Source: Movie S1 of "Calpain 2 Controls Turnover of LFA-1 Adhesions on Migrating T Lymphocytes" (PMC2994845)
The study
The authors film human T lymphoblasts, expanded from blood, crawling on glass coated with ICAM-1, the ligand of the integrin LFA-1. They test whether the protease calpain and calcium entry have a role in LFA-1 adhesion and migration, using inhibitors and siRNA.

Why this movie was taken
It appears to be the untreated control for a companion movie of cells given the calpain inhibitor calpeptin (50 µg/ml). The caption names no treatment and the frames carry no label, so the condition rests on caption and file order. Live cells were labelled with Alexa488-conjugated Fab' fragments of the antibody YTH81.5, which binds LFA-1 without blocking its function; green shows LFA-1. Single panel, laser scanning confocal microscope. Cells had migrated for about 20 min before imaging. The methods give one image every 10 s; the file has 12 frames with no printed clock. Scale not given.

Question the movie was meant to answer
How is LFA-1 distributed on a T cell moving on ICAM-1, and how do the cell's shape and its rear change as it moves?

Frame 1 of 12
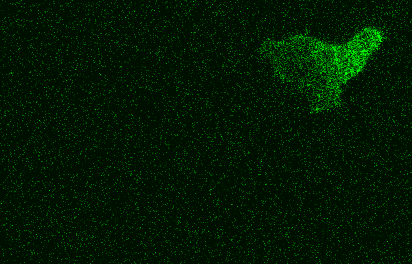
A T lymphoblast crawls by coupling its actin machinery to the integrin LFA-1, which grips ICAM-1 on the glass. In migrating T cells generally, actin polymerisation pushes a thin lamella forward, LFA-1 bonds hold the middle of the cell, and myosin contraction pulls in the rear, or uropod, where old bonds must let go. Calpain, a calcium-dependent protease, can cut talin and other integrin-cytoskeleton linkers, so it could affect either the making or the release of adhesions. This cell, apparently untreated, gives the baseline for LFA-1 distribution and rear retraction. The non-blocking Fab' reports where LFA-1 is, not whether it is active or bound.

After about 20 min on ICAM-1, the cell is already spread and polarised. It carries LFA-1 over its whole visible outline, but unevenly: the label is weak across a broad, ragged-edged sheet and strongest in the narrower body and the blunt projection at the opposite end. The sheet is probably the lamella and the projection the uropod, with a shorter, dimmer extension to one side. The stronger signal could mean more LFA-1 per membrane area, or simply thicker or folded membrane in the optical section. One still frame cannot establish direction; movement toward the sheet would support this reading.

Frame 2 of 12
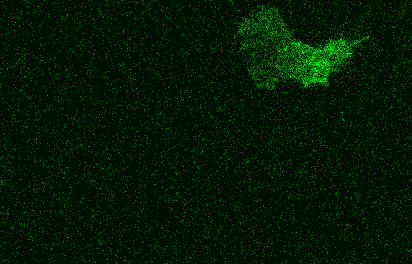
The T cell is migrating toward its broad sheet, which confirms that the sheet is the lamella and the projection the uropod. In about 10 s, by the stated interval, the lamella advances and widens into a lobed fan, probably as new actin polymerises along its edge. It stays weakly labelled for LFA-1, so the new front does not visibly gather the integrin.

The rear detaches fast enough to keep up: the blunt uropod shortens toward the body, probably pulled by myosin contraction as its bonds to ICAM-1 let go. Release looks incomplete, because a thin LFA-1-positive strand now trails back into the area the uropod had occupied. It is probably a retraction fibre, membrane drawn out from a spot still stuck to the glass, though the Fab' cannot show that its LFA-1 is bound. The side extension also shortens into a brighter stub, which fits membrane bunching as it is withdrawn as well as LFA-1 concentrating there.

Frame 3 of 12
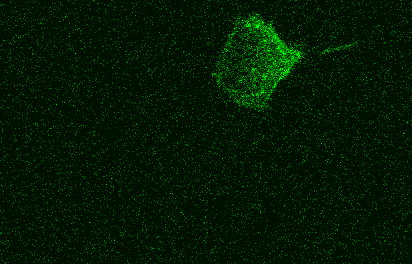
The T cell now releases most of its rear in a single step. The uropod and narrow body collapse into the cell, and the rear moves roughly twice as far as the front, leaving the cell shorter, wider and kite-shaped. This fits myosin tension building against LFA-1 bonds until they give way together, although neither tension nor bond state is labelled. The near-straight sides converging on a pointed tail also suggest a contractile rear cortex. The side stub is gone, probably absorbed in the same retraction.

Detachment leaves membrane behind: a thin LFA-1-positive strand now lies where the uropod was, with a visible gap between it and the tail. It may have snapped off, or a tether too thin or out of focus may still join it. Its far end has drawn in slightly, so it was not firmly held at that tip.

LFA-1 label remains strongest toward the rear, now along the tail and its flanking margins, while the advancing lamella stays mostly dim.

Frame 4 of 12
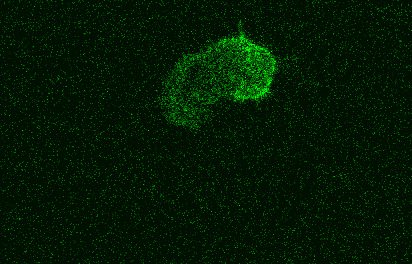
The T cell now advances mainly by protrusion. Its lamella extends roughly twice as far as the rear moves, reversing the balance of the previous interval and elongating the cell. Perhaps releasing the rear freed membrane and lowered resistance for actin-driven extension, but one alternation does not establish a cycle. The new lamella also curves toward one flank, leaving a concave margin between itself and the body, so the cell is beginning to turn.

The pointed tail has rounded into a broad rear, as expected if its main attachment has yielded and cortical tension is drawing it smooth. Release is again incomplete: a short, very faint LFA-1-positive strand runs from the rear margin back to about where the tail tip had been, probably a new retraction fibre. One flank has pulled in too, leaving a brighter spike near its former corner that is probably another. The older strand has left its place farther back; it may have been reeled in, drifted off or left the focal plane.

LFA-1 label is densest in the rounded rear and along its rim, and sparse in the lamella. Greater cell thickness could still contribute to that difference.

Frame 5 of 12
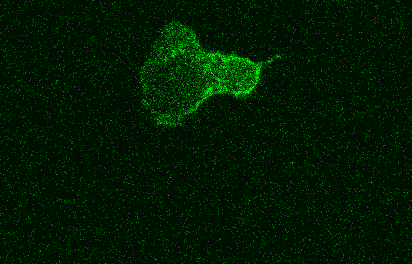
The T cell stops turning and widens its front into a fan. A new lobe spreads from the flank opposite the one it had been curving toward, while the leading margin also moves forward. The turn suggested in the last note was therefore not sustained. Actin assembly has probably shifted along the edge, so competing protrusions steer the cell.

The rear follows at a pace similar to the leading margin, and the body narrows into a blunt uropod, probably squeezed by cortical myosin. The flank spike is gone. The faint rear strand has probably become the brighter LFA-1-positive fibre that now extends from a rear corner to about where the rear margin had been; its far end has moved forward, so it was being pulled in as well as drawn out. That position fits membrane held by a lingering attachment as the rest of the rear let go.

LFA-1 label stays strongest in the uropod and its rim, and now also lines the concave margin running into the lamella. Integrin could be concentrating there, or the membrane could be folded or seen edge-on. Most of the lamella, including its leading margin, remains weakly labelled.

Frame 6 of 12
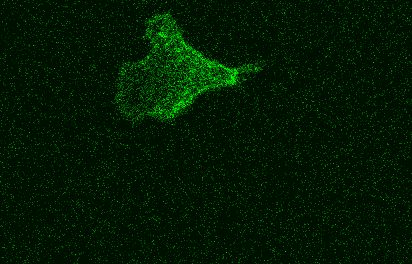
The T cell's front splits into two competing protrusions while its rear keeps pace. The main lamella advances about as far as the uropod retracts, and the lobe on one flank extends less and narrows, leaving a notch between them. Actin assembly has probably weakened at the notch, although local membrane withdrawal could also contribute.

The blunt uropod tapers to a point, as expected if its corners have let go and cortical contraction is gathering what remains toward a last attachment. The LFA-1-positive fibre behind it ends near the former rear margin. Its far end has moved forward about as far as the uropod, so the fibre keeps much the same length: either its hold on the glass slipped and it was pulled along, or it was reeled in and a new one drawn out from that margin. A second, much shorter stub beside it suggests another small hold.

LFA-1 label is dense at the uropod tip and along one rear flank, and the strongly labelled body now covers ground the dim lamella held. The front-to-rear gradient therefore travels with the cell, through integrin redistribution, forward movement of the thicker body, or both.

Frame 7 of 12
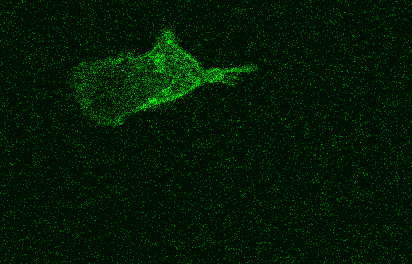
The T cell resolves the competition at its front: the main lamella surges ahead while the flank lobe shrinks to a narrow, pointed stub. The stub stays about level with the old lobe along the cell's path as the lamella moves past, so it is probably a losing protrusion, with actin assembly falling and contraction drawing it in.

The rear no longer keeps pace. The body pulls forward and pinches into a neck, but the uropod tip moves little, leaving a small swelling with a forked, LFA-1-positive end near its former position. This supports the last note's idea of a lingering rear attachment: protrusion and body contraction now outrun release, so the cell lengthens. The longer fibre's far end has drawn in only slightly.

LFA-1 label remains strong along the flank opposite the stub, in the tail, and in a patch near the stub's base, where withdrawn membrane may be piling up. The newly extended lamella is again comparatively weakly labelled.

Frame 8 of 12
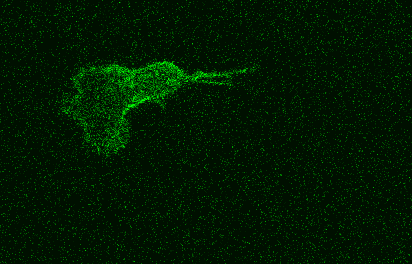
The T cell turns by redirecting its front: the lamella pushes a broad new lobe toward the flank opposite the old stub, much farther than its leading margin moves forward. Actin assembly has probably shifted to that side. The stub collapses into a rounded shoulder, confirming it as a losing protrusion, probably drawn in by cortical contraction.

The rear releases only partly. The body moves on and the uropod swelling thins into two LFA-1-positive strands, while their far ends shift only slightly. This fits membrane and contents draining forward from two small lingering attachments, with the earlier fork as their beginning. A short spike on the turning-side flank ends near the former margin, so it may be another retraction fibre, although a small protrusion is possible.

LFA-1 label is strong along the concave margin between body and new lobe, where membrane may be bent or seen edge-on. The lobe itself is weakly labelled, so even a rapidly extending front does not visibly concentrate LFA-1.

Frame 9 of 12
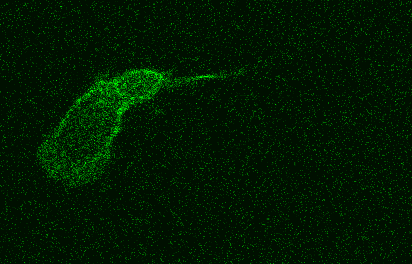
The T cell commits to its turn: the lateral lobe becomes the new front, and the cell realigns along a curved axis. The lamella extends about twice as far as the body's rear moves, while the former forward corner withdraws into a smooth outer flank. Actin assembly has probably concentrated at the new front, with cortical contraction suppressing protrusion along the sides.

The body rounds into a compact oval as the two trailing strands give way to one visible LFA-1-positive fibre. The shorter strand may have released, merged or left focus. The remaining fibre's far end draws in only slightly while the body moves on, so a small attachment probably lingers. Its middle is brightest and its link to the body faint, as if the membrane there is thinning. The spike on the inner flank leaves a small LFA-1-positive trace near its old place, now apart from the cell's edge, which favours a retraction fibre over a protrusion.

LFA-1 now outlines the body and both lamellar flanks, fitting surface membrane seen edge-on. The broad tip looks marginally stronger than the dim mid-lamella, perhaps from ruffling, but the rear of the cell still carries nearly twice the label of the front.

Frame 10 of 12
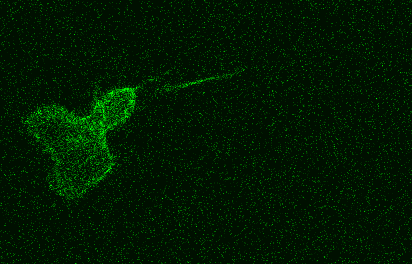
The T cell reopens competition at its front: a broad new lobe pushes out from the outer flank while the existing front advances much less. Between them the former forward corner withdraws into a concave margin, so actin assembly has probably restarted on one side and weakened at the corner. The last note's commitment to the turn, with its sides suppressed, was therefore premature.

The rear now moves at least twice as far as the existing front, and the body draws in behind a narrowed neck, as expected if a rear hold has yielded to cortical contraction. A visible gap separates the trailing LFA-1-positive fibre from the uropod, and a faint strand at the rear corner does not line up with it. The fibre may have snapped, but it has not recoiled: it stays long and straight, and its near part has swung toward the body's new position while its far end has barely moved. That fits a fibre stuck to the glass at one end and still pulled from the other through a tether too thin or out of focus to see.

LFA-1 label remains strongest around the body, neck and inner flank. The new lobe carries modest label, with no marked enrichment at its edge.

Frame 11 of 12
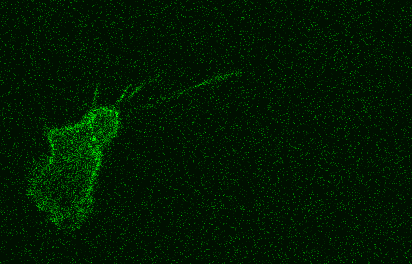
The T cell settles the competition at its front: the existing lamella advances and widens toward the outer flank, while the newer lobe withdraws into a blunt corner. Actin assembly has probably shifted back to the lamella. The opposite flank straightens as its corner draws in, probably by cortical contraction, so the cell regains one elongated axis.

The rear keeps pace with the front, and the neck shortens and broadens as the body moves up behind the lamella. Three short LFA-1-positive strands now extend back to around the former rear margin, one of them continuing faintly beyond it. They fit retraction fibres drawn from several small lingering attachments, with faint precursors of at least two in the previous frame.

The old fibre's near portion swings further toward the uropod's new position and can be followed, faintly, closer to it than before, while its far end draws in only slightly. A broken fibre would more likely shorten toward its anchor, so a thin tether is probably still pulling it, although the last stretch to the body is not visible.

LFA-1 label is strongest along the straight flank, the body rim and the withdrawn corner, while the front stays comparatively weak.

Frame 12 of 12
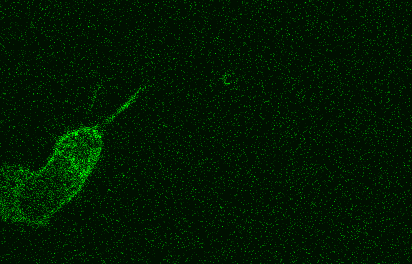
The T cell turns again: its lamella extends from the outer flank, at least as far as the rear moves, while the former forward tip draws back slightly. Actin assembly has probably shifted to that side, so the single axis in my last note was temporary. The front now leaves the field, so its full advance and edge label cannot be judged.

The rear keeps advancing as a broad, rounded body; the neck and withdrawn corner are absorbed, probably by cortical contraction. The old fibre has collapsed to a small LFA-1-positive curl near its far end, as if it broke and recoiled, leaving membrane on the glass. One stronger strand replaces the paired rear strands, ending near one former tip, so they probably merged or one released. The third is faint and visibly separated from the body.

LFA-1 remains strongest in the body and along the convex flank. Across the movie, the front repeatedly redirects while the rear releases promptly but incompletely, through thin tethers; calpain's role needs the inhibitor comparison.

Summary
The T cell crawls by extending an actin-driven lamella, gripping ICAM-1 through LFA-1, and contracting its rear to break old bonds; this is known from other work, and only LFA-1 is labelled here. Times assume the stated 10 s interval. At 0–10 s the cell advances toward its broad, weakly labelled lamella. By 20 s the uropod collapses into the body, and by 30 s the front extends faster than the rear, so protrusion and retraction are not locked together. A second lobe appears at 40 s; at 50–60 s the front splits and one lobe wins, while a lingering attachment draws the tail into a neck and forked end. The front then swings into a turn (70–80 s), tries a competing lobe (90 s), settles (100 s) and turns again (110 s), leaving the field. Meanwhile the rear rounds up and follows, trailing thin LFA-1-positive fibres. The longest swings after the moving body at 90–100 s, probably still tethered, and ends at 110 s as a small, isolated curl on the substrate, probably after breaking.

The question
The movie answers this partly. LFA-1 covers the whole visible cell: weak in most of the lamella, stronger in the body, uropod and flanks. The rear two-fifths of the cell carry about 1.6 to 2.6 times the label of the front two-fifths in every frame, least when the cell is most compact (frame 3). Label also outlines the body and lamellar flanks, clearly in frame 9, but the leading edge is never strongly enriched. The cell alternates between elongated, compact and curved shapes. Its rear retracts promptly, with a brief delay in frame 7, and keeps only a few thin tethers (frames 9, 11, 12). In the companion movie of a calpeptin-treated cell, the front still moves but a bundle of many long LFA-1-positive fibres stays behind it through all ten readable frames, so sparse tethers here fit an untreated cell. With one cell in each movie, this suggests but cannot establish a role for calpain in rear release, and calcium is not tested. Nor can the movie separate integrin density from membrane thickness, or show which LFA-1 is active or bound.

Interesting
1. The cell leaves an LFA-1-positive remnant behind (frame 12), and a smaller trace lies briefly apart from its inner flank (frame 9). Rear release may include membrane breakage as well as bond release, costing the cell some integrin. I am fairly sure the remnant comes from the fibre, less sure that it is detached. Faster imaging with a membrane dye and interference reflection would test both.

2. Lobes compete at the front, and losers shrink as winners extend (frames 6–8, 10–11). They may share limited actin regulators or membrane tension. The competition is clear; the mechanism is a guess. Imaging F-actin and Rac activity, or locally photoactivating Rac, could separate these explanations.

3. LFA-1 label lines the flanks, especially concave margins beside new lobes (frames 5, 8, 9). Integrin might gather where protrusion is restrained, but edge-on or folded membrane could produce the same pattern; confidence is low. Ratio imaging against a membrane dye, plus TIRF with an active-LFA-1 reporter, would tell them apart.

